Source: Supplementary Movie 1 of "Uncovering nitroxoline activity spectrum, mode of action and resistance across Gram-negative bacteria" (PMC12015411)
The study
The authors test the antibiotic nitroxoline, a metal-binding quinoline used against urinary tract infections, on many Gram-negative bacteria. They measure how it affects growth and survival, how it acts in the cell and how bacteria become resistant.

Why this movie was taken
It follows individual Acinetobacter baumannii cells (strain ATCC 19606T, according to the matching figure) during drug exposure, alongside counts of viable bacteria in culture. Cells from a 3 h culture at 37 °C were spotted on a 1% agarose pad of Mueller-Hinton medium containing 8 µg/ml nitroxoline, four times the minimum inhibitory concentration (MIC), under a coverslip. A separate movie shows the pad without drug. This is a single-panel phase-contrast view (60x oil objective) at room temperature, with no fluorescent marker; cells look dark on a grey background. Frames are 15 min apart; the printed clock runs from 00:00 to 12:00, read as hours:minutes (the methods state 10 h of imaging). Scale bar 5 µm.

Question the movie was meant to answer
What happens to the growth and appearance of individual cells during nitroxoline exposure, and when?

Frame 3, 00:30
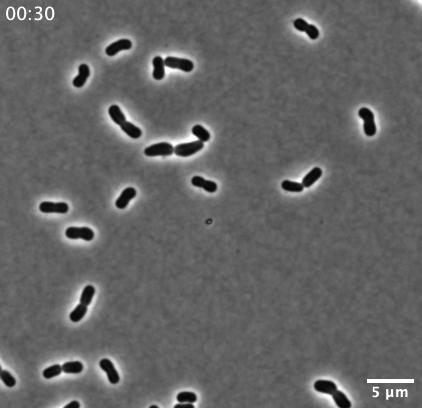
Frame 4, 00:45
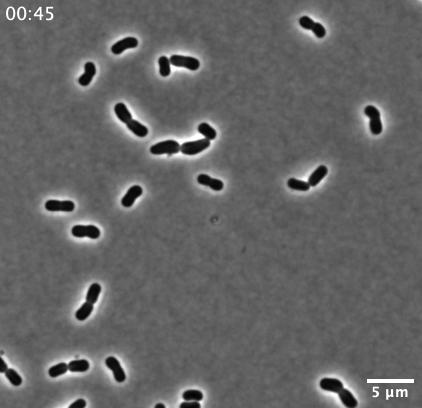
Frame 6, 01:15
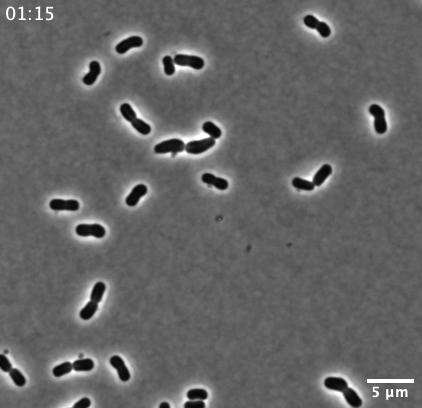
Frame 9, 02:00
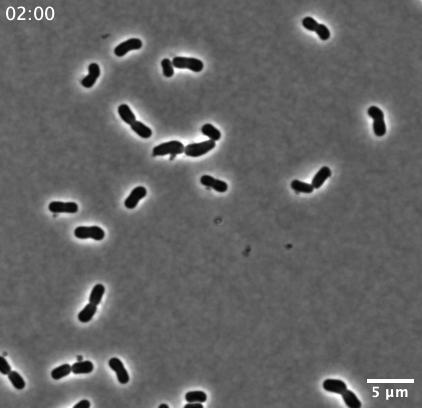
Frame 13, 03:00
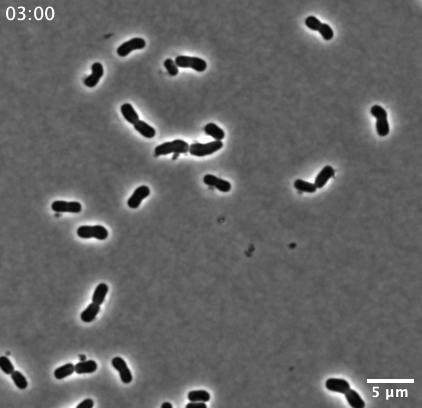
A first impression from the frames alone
Branched particles grow on bare agarose and on cells, then plateau together. Seen: specks appear on bare agarose at about 00:30-00:45, enlarge and branch over the next hours, then nearly stop. Cell-attached knobs and stalks follow a similar course. Established knowledge: nitroxoline chelates metals. Inference: a poorly soluble drug-metal complex may be nucleating on agarose and envelopes. If so, free drug and metal fall during the experiment, and the apparent blebs may not be membrane. Growth does not resume after the plateau.

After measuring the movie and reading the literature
Drug-pad "leaking cytoplasm" resembles particles growing off cells
In one antibiotic-pad field, four dark specks grew for hours on bare gel, and they look like the outgrowths on about half of the bacteria that the paper marks as escaping cytoplasm, so some of that "leakage" may be a deposit growing from outside; what it is made of is untested.

No movie shows a drug pad without cells, and nothing here identifies the material. What follows rests on one drug field.

The paper's Fig. 1f arrows knobs and tufts on A. baumannii and calls them release of cytoplasmic material. Do they come out of the cell, or grow onto it?

After drift correction, 4 particles grow on empty agarose. A reaches about 139 px, B 83, C 61, D 64, from zero at the start; 214 background boxes never exceed 4 px, and a speck present from the start does not grow. A, B and C lie 4-7 um from any cell, and A and B become lobed. This is growth in place on agarose. It could still be fed by substances that cells shed unseen.

By eye, 10 of 21 cells or linked groups carry distinct outgrowths by 12 h. Nine of the 10 keep dark bodies, 5 by measurement. The tenth, the small cell, fades as its tuft appears, which favours leakage there. A small bleb need not dim a cell, so dark bodies weigh against leakage without excluding it.

Abrupt lysis occurs in 2 of 21 groups, at 06:00 and 08:00, without a visible outgrowth first. Two events are too few to separate lysis from outgrowth.

The shared slowing is better supported than I first wrote. With one measure, half size comes at 3.0-4.25 h off cells and 4.5-4.75 h on four cell sites; growth from 6 to 12 h is 17-46% and 44-64%. The courses are similar, but cell sites lag and there is no common stop. Depletion of drug or metal is not shown.

Controls limit the claim. The drug-free pad has no branched particle or outgrowth, yet two round dots slowly darken and about three cells pale. E. coli at 2 ug/ml shows one rounded growing particle, first seen at a sharpness step, and no cell outgrowths.

A nitroxoline-metal precipitate is plausible: the drug binds copper and zinc, nitro-hydroxyquinolines dissolve poorly, and an iron-hydroxyquinoline complex precipitates in ethanol. Medium salts and cell-derived aggregates remain open.

The source prints two of the particles, unlabelled. Supplementary Figs 2 and 3 contain no micrographs. Killing rests on colony counts and independent MBC data, so only the reading of the arrowed outgrowths in this field is in question.

Deciding test: a cell-free drug pad, with membrane and DNA dyes on the outgrowths.

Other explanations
1. Cytoplasm or membrane extruded from damaged cells (authors' reading): about 30% for most of the 10. For: the small cell (1 of 10) loses density as its tuft appears; the left tapered cell becomes irregular and streaked; nitroxoline perturbs the E. coli outer membrane; dye-proven blebs exist with another agent. A bleb need not dim a cell much, so dark bodies do not exclude it. Against: 4 similar particles without a cell.
2. Cell-released protein, LPS or DNA aggregating at a distance: about 20%. Invisible leakage before lysis cannot be excluded; A-C lie 4-7 um from cells.
3. Medium salts or drying: about 20% for composition. For: 2 control dots darken. Against: they stay round.
4. Focus change or settling: about 5%. For: A and B appear near the focus step at frames 3-4. Against: the pre-existing speck does not grow; C starts around 02:00.

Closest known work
Nearest: PMC12015411 (source, opened in passages): the same cell structures read as cytoplasmic release; off-cell growth pictured, not discussed. New: measured growth of 4 off-cell particles and the similarity in look and pace. PMC6737244 (opened in passages): peptide-treated V. cholerae; dyes show cytoplasm in blebs, with loss of contrast; no off-cell growth in those passages. PMC10215364 (opened): Fe(8-hydroxyquinoline)3 precipitates from ethanol. PMC9820345 (opened): limited water solubility, metal complexes. PMC11791683 (opened): A. baumannii MBC equal to MIC or one dilution higher. Not opened: PMC4790243 (5-chloro-8-hydroxyquinoline gels, fibrous) and PMC8289221 (bacteria-induced mineral precipitation), both from a check. Nine searches run (my first draft said eight); none returned nitroxoline deposits on bacteria or pads. Only open PubMed Central titles and abstracts were searched.

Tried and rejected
Focus as sole cause: rejected. Lysis feeding particles: no clear step, but only 2 events. My first claim that 'plateau together' fails: weakened when the same measure was used off and on cells. My first use of lysed cells lacking outgrowths as evidence: too few (2). Automatic speck counts were dominated by halo texture and discarded. Tracking failed for two of four control dots. V-pair timing and early bent-pair frames spoiled by alignment errors. Surface-versus-agarose nucleation density not tested.

